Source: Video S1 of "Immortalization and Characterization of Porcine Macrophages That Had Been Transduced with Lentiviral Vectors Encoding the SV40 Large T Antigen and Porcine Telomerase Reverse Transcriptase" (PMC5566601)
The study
The authors use lentiviral vectors carrying SV40 large T antigen and porcine telomerase (pTERT) to make a macrophage line, IPKM, from primary pig kidney-derived macrophages, and test which macrophage properties the line has.

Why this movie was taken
It is part of the tests of phagocytosis and phagosome maturation. IPKM (5 × 10^5 cells in a 35-mm glass-bottomed dish, growth medium, 37°C) were given 20 µg/ml E. coli BioParticles covalently conjugated with pHrodo, a dye that fluoresces more strongly as its surroundings become more acidic. Single panel, inverted fluorescence microscope: grey is the transmitted-light image of the cells; red is taken to be the pHrodo signal (the colour is not stated in the paper). The printed clock, read as hours:minutes, runs from 00:00 to 04:00; 121 frames, so about 2 min apart if evenly spaced. No scale bar is visible in the frames seen.

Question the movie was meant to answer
Does pHrodo fluorescence change in IPKM cultures after the particles are added, and if so when, where and in how many cells?

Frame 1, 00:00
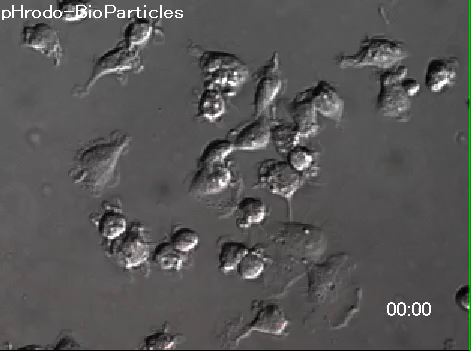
These immortalized pig kidney macrophages are at the start of a test of whether they still do a macrophage's core job: engulfing bacteria and acidifying the compartment that holds them. In macrophages generally, surface receptors bind a particle, actin pushes membrane around it, and the sealed phagosome then fuses with endosomes and lysosomes while the proton-pumping V-ATPase lowers its pH from near neutral to about 5. pHrodo on the killed E. coli reports that last step: particles in the medium or merely stuck to a cell should stay dim, as found in mouse bone-marrow macrophages (PMC5012892), and those in acidifying phagosomes should brighten. The signal therefore reads acidification following uptake, not binding.

At 00:00 almost no cell carries pHrodo signal; the one possible exception is a faint speck at the edge of a cell near the bottom, too weak to call a phagosome. The population is adherent but mixed: some cells are rounded, some elongated with trailing processes, and a few are flattened into thin sheets. Ruffled, spiky margins suggest active actin, though one frame cannot show movement. Several cells already contain round, vacuole-like structures without signal, so these are probably pre-existing vesicles rather than acidified, particle-filled phagosomes. The dark baseline means any later intracellular brightening is newly acquired; particle handling is the likeliest source, although without particle-free cells a slow rise in autofluorescence could also contribute.

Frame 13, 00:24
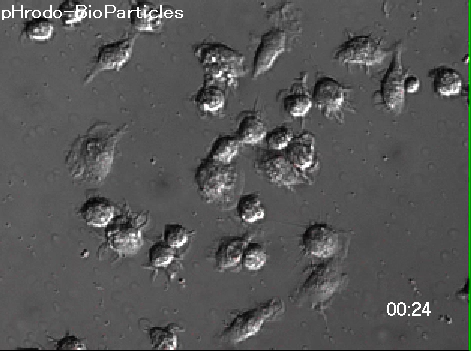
The macrophages are meeting the bacterial particles, and the first hint of phagosome acidification appears, although nothing is strong yet. Small grains, absent or rare at 00:00, now dot the dish between cells, many of them there by about 00:06; they are most likely E. coli particles settling from the medium. In the central cluster a pHrodo point shows from about 00:18, where a round cell meets its broad neighbour, and at 00:22 it is brighter than the loose clumps before dimming by 00:24. It could be an early acidifying phagosome, but at a cell border it could also be a particle trapped between two cells. The elongated cell at upper right has a fainter point, barely above background, and some extracellular clumps look as bright as that, so a faint point alone does not prove uptake.

The cells themselves are very active. The two broad, flat cells at lower right pull in their thin sheets over about 20 minutes; the upper one rounds up with radiating spikes, probably retraction fibres or filopodia. A thin tether linking it to a neighbour parts between 00:14 and 00:16, and the central chain loosens. Such actomyosin-driven remodelling could help cells sample particles, but handling or ordinary migration could also explain it.

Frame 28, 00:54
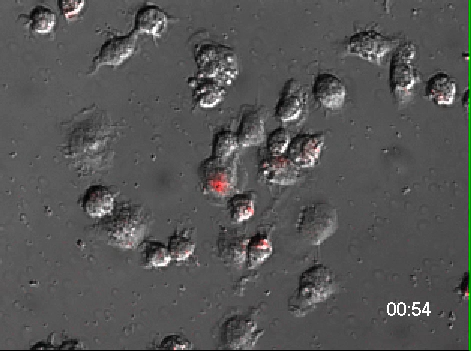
The macrophages have begun acidifying what they have eaten. In the broad cell at the lower end of the central chain, the first strong responder, faint pHrodo points at 00:28 become a compact focus by 00:34, which keeps enlarging and brightening to 00:54. Its persistence inside the cell, while the loose grains on the dish stay dim, favours acidifying phagosomes over stuck particles, although the engulfment itself is not resolved. In other macrophages, dynein carries maturing phagosomes along microtubules toward the cell centre, most persistently when they are large (PMC5719076); that could explain the single cluster here, but so could uptake of one clump.

Other cells start almost as early but build more slowly. The point at the border of two central-cluster cells brightens again at 00:26 to 00:32, and both cells then gain scattered puncta; the small round cell just below the chain shows weak points from about 00:30, and several scattered cells follow from about 00:40. The right-hand cell of the lower pair brightens sharply by 00:54. The flat cell at far left and several others remain essentially dark, so onset is staggered. Uneven particle encounters, uptake or maturation rates could each cause this. Dark cells may still hold particles that are not yet acidified.

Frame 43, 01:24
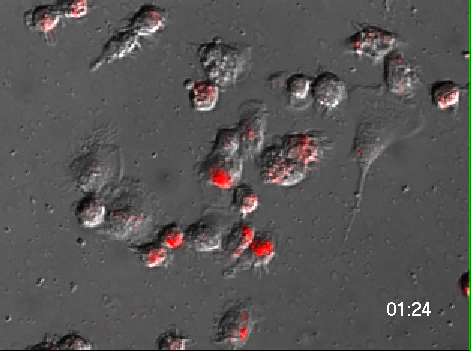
Phagosome acidification is spreading through the population and deepening in individual macrophages. Most cells now carry some pHrodo signal, and about half a dozen hold strong foci. In the right-hand cell of the lower pair, streaks and points at 00:54 merge into a large, bright mass between about 01:06 and 01:12, and the right-hand cell of the small round pair to the left keeps nearly the same pace. Their two partners lag: both still hold separate puncta at 01:14 and form larger masses only by 01:24, so touching cells do not respond in step. The merging favours inward transport or phagosome fusion over uptake of a single clump, although rounding could also stack separate phagosomes together. The neighbouring cluster keeps many scattered puncta, so gathering is not universal. Continued brightening could reflect further uptake, falling pH or both.

The two flat lower-right cells spread, touch and separate. One travels several cell diameters in about 16 minutes behind a broad lamella, drawing out a long tail, yet shows only a weak punctum. The other, paler still, slides past the lower pair and settles between the two bright pairs by about 01:18. Motility alone therefore does not predict acidified load; perhaps these cells have captured few particles or are maturing them slowly.

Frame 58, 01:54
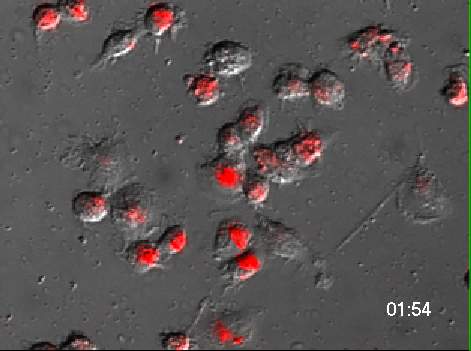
Phagosome acidification now reaches nearly every macrophage, with new strong responders still appearing. The rounder cell of the upper-left elongated pair goes from faint pHrodo puncta at 01:24 to a large mass by 01:54, while its partner shows only a small edge signal. The two round cells right of the upper centre, nearly dark at first, gain weak internal puncta in turn, the left one by about 01:36 and the right one by about 01:46, and the flat far-left cell shows a faint central spot. The first strong responder keeps loading: its focus widens by about a third and its summed signal rises by more than half, even though the centre already reaches the top of the display. Its true gain is therefore probably larger, and its load is not levelling off.

The pale cell between the lower bright pairs flattens by 01:34, then glides past the right-hand pair behind a wide lamella, still almost without signal. The long-tailed cell turns, re-spreads and gains a few central puncta while its tail stays anchored. Both support the earlier point that motility does not predict acidified load. Flattening may also thin out a cell's signal, but the bottom cell spreads and keeps bright foci, so low uptake or slow maturation seems likelier.

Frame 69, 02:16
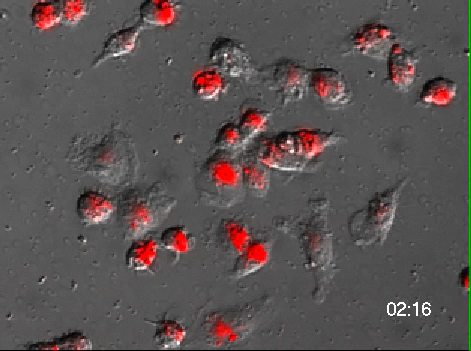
Acidification is now mostly deepening in macrophages that had already responded, while their shapes change around the load. The two small cells at the top of the central chain go from faint, loose puncta to compact, brighter pHrodo foci by 02:16, as expected if maturing phagosomes gather near the cell centre. Below them, the first strong responder spreads a thin sheet from about 01:58, yet its focus stays compact, so that clustering is not merely a product of rounding. Its small neighbour flattens and its signal breaks into weaker puncta, but its summed signal stays roughly level; this favours spreading out of its phagosomes over loss of acidity, and shows that shape can affect apparent brightness.

The pale wandering cell throws a broad lamella toward the long-tailed cell, whose own sheet is spreading. The tail shortens from 02:00 and is gone by 02:04, the two thin sheets meet at about 02:06, and both cells draw back by 02:10, one becoming elongated and the other contracting toward a spindle. Mutual retraction after contact is one explanation; adhesion release and actomyosin contraction in each cell separately is another. Both hold only faint central signal, and a grain riding on the pale cell's edge stays dim. The pale upper-central cell remains nearly dark beside a bright neighbour, so local particle supply alone probably does not explain the differences.

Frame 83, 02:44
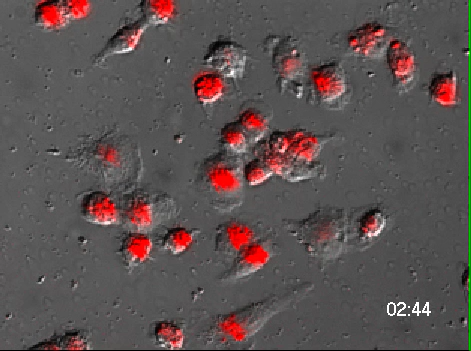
Most macrophages deepen their acidification, and two slow cells now show real gains that shape cannot explain. The flat far-left cell's central spot rises several-fold in summed pHrodo signal by 02:44 while the cell stays spread, which points to late uptake or slow maturation. The former long-tailed cell contracts from a spindle into a small round cell by 02:30; its focus remains modest, but its summed signal about triples over the interval, more than gathering alone should give. The small neighbour of the first strong responder rounds up from about 02:22 and its weak puncta return as a compact, brighter mass before it joins the cluster beside it, supporting the earlier view that flattening had dispersed its phagosomes rather than neutralised them. The bottom cell extends a long process while its bright phagosome cluster stays in the cell body, consistent with central retention.

The pale wanderer re-spreads and remains faint, yet from about 02:26 it carries a row of grains along one margin with little or no signal, probably particles bound to its surface. If so, it meets particles without yet acidifying most of them, and attachment alone does not brighten pHrodo. The pale upper-central cell shows its first weak internal puncta from about 02:30, so it too is starting, although it remains far dimmer than its neighbour.

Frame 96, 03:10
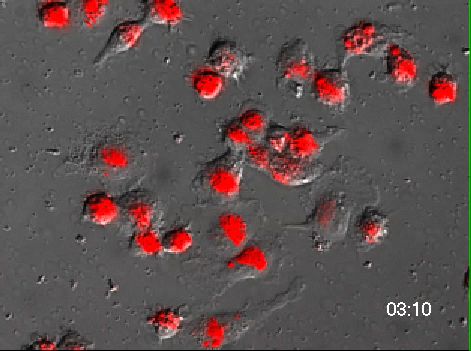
Slow responders are now catching up, while early responders keep their acidified cargo central even as they flatten. The pale upper-central macrophage, with only a few weak pHrodo puncta before, multiplies them between 02:44 and 03:10, so it is delayed rather than unresponsive; late uptake or slow maturation could each explain this. The flat far-left cell's central spot nearly triples in summed signal while the cell stays spread, again arguing against a purely geometric effect. The cell right of upper centre also develops a brighter focus near its lower edge.

The lower bright pair gives the clearest separation of shape from load: both cells spread into broad, thin sheets by 03:10, yet their pHrodo masses stay compact, probably because microtubule transport holds phagosomes near the nucleus. The first strong responder's small neighbour instead elongates along the cluster, and its signal appears to disperse again, so retention varies. The pale wanderer draws in much of its sheet and still has dim grains on its margin; its central signal rises by about half but stays several times below that of strong responders, consistent with a low acidified load so far.

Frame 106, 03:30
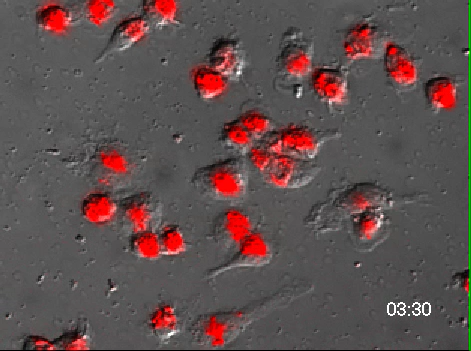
Few macrophages start a new response now; the population mainly reorganises acidified cargo and adds to it. In the lower bright pair, the lower cell keeps its broad sheet until about 03:20, then draws it into a narrow tail by 03:30, probably by actomyosin contraction. A small pHrodo punctum lying apart from the main mass until 03:26 is no longer separate once the cell body rounds up, so contraction can gather phagosomes as well as transport can. The cell now touches its partner.

The pale wanderer gives up its old sheet by 03:16, arches over the small, formerly long-tailed cell by 03:22 and fans out on both sides by 03:26. That neighbour extends its own lamella from 03:14 but keeps a compact focus. The wanderer is still dim beside most cells, but its diffuse signal draws together and its summed signal nearly doubles, so it is now gaining acidified cargo as well as rearranging it. The neighbour's signal does not fall during the contact, and there is no clear sign of cargo transfer.

The cell right of upper centre consolidates its edge signal into a fuller, more central focus, and the late upper-central responder gains by more than half from a low start, consistent with slow accumulation or maturation.

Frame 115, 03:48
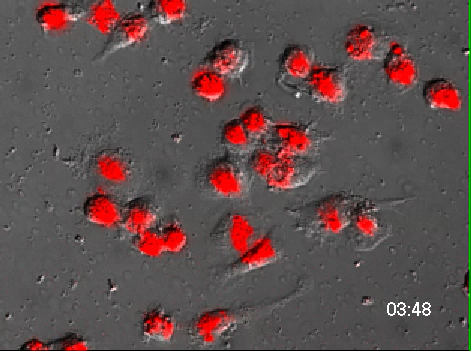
The slowest macrophages are still building acidified cargo late in the assay, and the pale wanderer now does so fastest. As its cell body shifts away from the small, formerly long-tailed cell into the lamella on its other side, its pHrodo signal becomes a distinct central focus from about 03:40, clearer still by 03:48. Its summed signal more than doubles over these 18 minutes; gathering of scattered phagosomes would concentrate signal but should add little to the total, so delayed uptake or maturation fits better. The dim grains once lining its margin could have supplied some of this cargo, though their entry is not seen. The neighbour keeps its own compact focus, so there is still no evidence of cargo transfer.

The bottom cell contracts its body while its long process thins to a strand, and an outlying punctum is no longer separate from the main mass by 03:48, again consistent with contraction gathering phagosomes. In the lower bright pair, the lower cell exchanges its narrow tail for a low sheet by about 03:36 to 03:40 without losing its concentrated load. The late upper-central responder changes little, so acidified load remains uneven even though nearly every cell responds.

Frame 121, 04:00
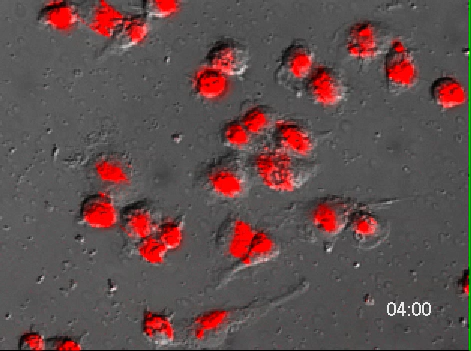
The macrophages end the assay with acidified cargo in essentially every visible cell; no new responders appear, but loading has not clearly stopped. The former pale wanderer's loose pHrodo puncta become a fuller, brighter focus by about 03:52 that persists to 04:00 as its body rounds, and its summed signal rises by about a third, consistent with continued acidification plus gathering of phagosomes. The late upper-central cell still holds weaker, scattered signal.

Motility continues: the bottom cell's thin strand thickens into a definite tail while its load stays in the body, and the lower bright pair press together as one draws out a tail.

Across four hours, clear signal arose around half an hour in, reached most cells by 01:24 and nearly all later, always concentrated inside cells while the loose grains on the dish stayed dim. The summed signal of the field was still creeping up at 04:00. This supports phagocytosis with phagosome acidification in IPKM. Saturated signal hides final differences in load, and without a V-ATPase or uptake inhibitor this movie cannot separate uptake rate from acidification rate.

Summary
IPKM cells take up killed *E. coli* and deliver them to acidifying compartments. In macrophages generally, actin closes membrane around a particle, then fusion with lysosomes and V-ATPase proton pumping lower phagosome pH, which brightens pHrodo. The movie shows the acidification readout, but does not resolve engulfment.

At 00:00 the cells were essentially dark. By 00:24, probable particles dotted the dish, and the only distinct signal had been one point at a border between two cells. One macrophage developed a clear focus between 00:28 and 00:34, which kept growing. Most cells had some signal by 01:24, about half a dozen strongly. Responses deepened as scattered puncta gathered into compact masses, while the slowest cells started or strengthened only after about 02:30, the last becoming bright by 03:52. By 04:00 essentially every visible cell was positive, and the field's summed signal was still rising slowly.

The cells kept spreading, contracting and migrating throughout. Their loads often stayed compact during flattening, probably held centrally by microtubule transport, although some dispersed and regathered with shape.

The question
Yes: pHrodo fluorescence rises markedly. Faint points appear by 00:22–00:28 and a clear focus by 00:34; signal is in most cells by 01:24, nearly all by 01:54–02:16, and all of the roughly 30 cells in view at 04:00. It concentrates inside cell bodies, while loose grains on the dish stay dim throughout. The 00:00, 01:24, 02:16 and 04:00 frames show this best.

The movie answers when, where and in how many cells clearly for this one field, assuming the fluorescence is pHrodo. It answers the mechanism only partly: no particle-free control, uptake or V-ATPase inhibitor or pH calibration is shown, and saturation, which begins in the brightest cell by about 01:30, obscures later loads. In mouse bone-marrow macrophages, cytochalasin D and nocodazole reduce this kind of signal, and bafilomycin supports its dependence on acidification (PMC5012892).

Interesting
1. Onset is staggered by about two hours. The upper-central cell stayed nearly dark beside a bright neighbour until about 02:30, so local particle supply alone is an unlikely cause. The pale wanderer carried dim grains on its margin from about 02:26, yet its signal rose quickly only after about 03:16, which hints that engulfment or maturation can lag behind binding. Receptor level, cell-cycle stage or clonal variation might contribute. The delay is clear; its cause is unknown. Particles carrying pHrodo plus a pH-insensitive dye would separate uptake from acidification.

2. Phagosome positioning differs between cells. The first strong responder keeps one compact mass even when spread, whereas a cell in the central cluster remains granular at 04:00. Phagosome size may matter: in mouse macrophages 3 µm phagosomes travel persistently to the nucleus, while 1 µm ones move both ways (PMC5719076), so eating clumps or single bacteria could give these two patterns. Phagosome fusion or number could too. Moderately sure; test with confocal imaging, LAMP1 and tubulin labels, and dynein inhibition.

3. Several broadly spread or far-moving cells acidified late, and the population looks rounder by 04:00. Spreading may accompany a less phagocytic state, or loading may promote rounding; signal thinning and light stress are alternatives. Thinning is not the whole answer, because the flat far-left cell and the wanderer gained summed signal several-fold, the far-left cell while still spread. Low confidence. Track area, speed and total signal per cell, with particle-free and low-light controls.

